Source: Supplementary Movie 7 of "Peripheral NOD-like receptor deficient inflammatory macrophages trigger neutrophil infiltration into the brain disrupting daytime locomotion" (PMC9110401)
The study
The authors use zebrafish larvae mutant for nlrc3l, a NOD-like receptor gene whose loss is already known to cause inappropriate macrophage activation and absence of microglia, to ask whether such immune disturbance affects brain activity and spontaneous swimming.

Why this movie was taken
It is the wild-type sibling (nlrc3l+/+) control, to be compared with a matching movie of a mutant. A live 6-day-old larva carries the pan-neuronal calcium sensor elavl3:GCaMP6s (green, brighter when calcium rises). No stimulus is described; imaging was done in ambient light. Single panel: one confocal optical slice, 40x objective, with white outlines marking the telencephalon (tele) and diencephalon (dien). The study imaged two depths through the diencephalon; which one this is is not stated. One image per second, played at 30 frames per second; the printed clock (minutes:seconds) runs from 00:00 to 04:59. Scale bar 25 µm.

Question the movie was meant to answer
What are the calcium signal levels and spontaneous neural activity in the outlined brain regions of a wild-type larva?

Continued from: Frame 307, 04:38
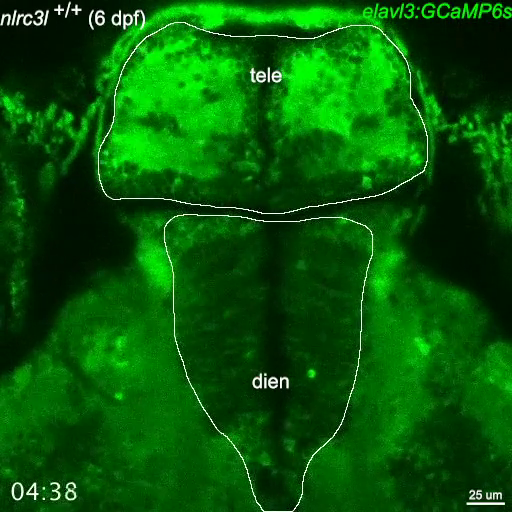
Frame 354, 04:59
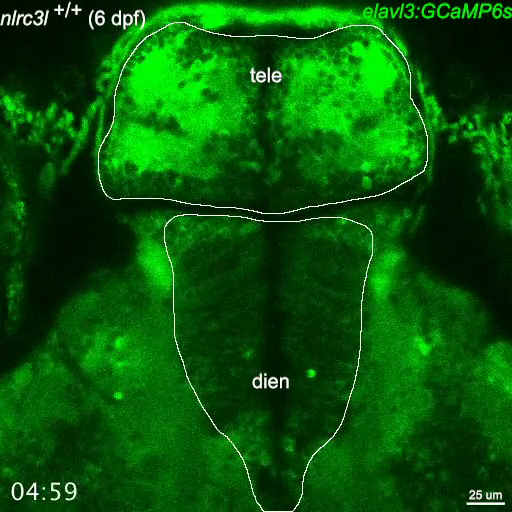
The telencephalon ends the recording still active, while the diencephalon rests. The anterolateral fall that began at 04:37 reaches its lowest point in both lobes at 04:39 and reverses within two seconds, so it was a brief bilateral pause; medial neuropil was also declining then. Medial neuropil brightens again from 04:44, first as a compact patch in one lobe. Around 04:47 to 04:52 the posterior medial neuropil of both lobes rises and fades, a small relative of the posterior bursts. Medial activity rises once more at 04:55 to 04:57 before easing at 04:59, when the signal is concentrated anterolaterally. Anterior circuits therefore shift their relative weight without clearly alternating, and shared drive still couples the lobes.

One posterior-margin neuron brightens at 04:44, peaks at 04:49 and fades by 04:55, while a neighbouring cell stays visible. It rises and falls with the posterior medial neuropil, so it probably belongs to that local circuit.

Diencephalic neurons show no further burst, and the small anterior profile seen at 04:38 fades. Over these five minutes, the wild-type forebrain thus shows near-continuous telencephalic cycling, three strong diencephalic events and a few weaker ones. That is the baseline for the mutant; this movie alone cannot show what nlrc3l loss changes.

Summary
Forebrain neurons in this wild-type larva fire spontaneously, and GCaMP6s reports the calcium entering during bursts or sustained firing. The telencephalon keeps a high signal and cycles throughout. Its first burst ignites the posterior neuropil and posterior midline cells of both lobes between 00:06 and 00:08 and fades by 00:17. A second (00:20) sweeps the anterior neuropil of both lobes, and the posterolateral neuropil peaks seconds later. Afterwards mostly anterior circuits rise and fall, with posterior surges at 01:36, 04:14 and 04:49. Matching regions of the two lobes usually move together in the same second, suggesting shared drive or commissural coupling, with some local activity on one side.

The diencephalon is usually dim. Its neurons brighten strongly together three times: anteriorly at 02:00, then further back at 02:49 and 04:31, when the probable midbrain also brightens. Weaker, mostly one-sided events occur at 01:09 and 03:07 to 03:10, with a fainter rise at 00:35. The strong events lose half of their signal in about three to four seconds as neurons probably clear calcium. The telencephalon stays active after each, so the regions couple only occasionally. The tissue does not shift during the strong events; the only abrupt jump, at 00:20, brings no diencephalic burst.

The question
The movie answers the question partly. Qualitatively, the wild-type telencephalon has high signal and near-continuous spontaneous activity, whereas the diencephalon has low signal with brief, sparse population events of graded size. Telencephalic changes at 00:08, 00:20 and 03:53 show the first pattern; diencephalic events at 02:00–02:06, 02:49–02:55 and 04:31–04:38, set against quiet frames such as 01:29, 02:48 and 04:59, show the second.

Absolute calcium cannot be read, because brightness also depends on sensor abundance and depth, and the brightest telencephalic neuropil is saturated, so its peaks are underestimated. One image per second misses single spikes and hides which region leads. One larva and one plane cannot define normal variation or show what nlrc3l loss changes.

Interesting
First, the three strong diencephalic events coincide with telencephalic activity, and the later two with probable midbrain brightening, yet the head does not move. The weaker events also involve the midbrain, which sometimes brightens alone (02:39, 04:20). In other larvae the optic tectum is spontaneously active without stimulation (PMC6021757). An arousal signal or an attempted swim without displacement could link the regions. I am confident of the co-activation but not of its cause. Faster volumetric imaging with tail recording would test it.

Second, coupling between lobes is tighter than coupling between neighbours within a lobe: over the recording, matching anterolateral, anteromedial and posteromedial regions correlate at about 0.8 across the midline, but anterolateral and anteromedial neuropil of one lobe only at about 0.5. Separate circuits, each paired across the midline by commissural axons or common input, could do this. Saturation makes the values approximate, and the posterolateral pair is weaker (about 0.5). Cutting the anterior commissure, or silencing one lobe, would test it.

Third, some single neurons fire out of step with nearby neuropil, such as the posterior medial cell that stays bright for nearly ten seconds around 03:25. They may be a distinct cell type. Confidence is fairly good that they are calcium transients, since the tissue is stable then. Volumetric tracking with transmitter-type reporters would help.

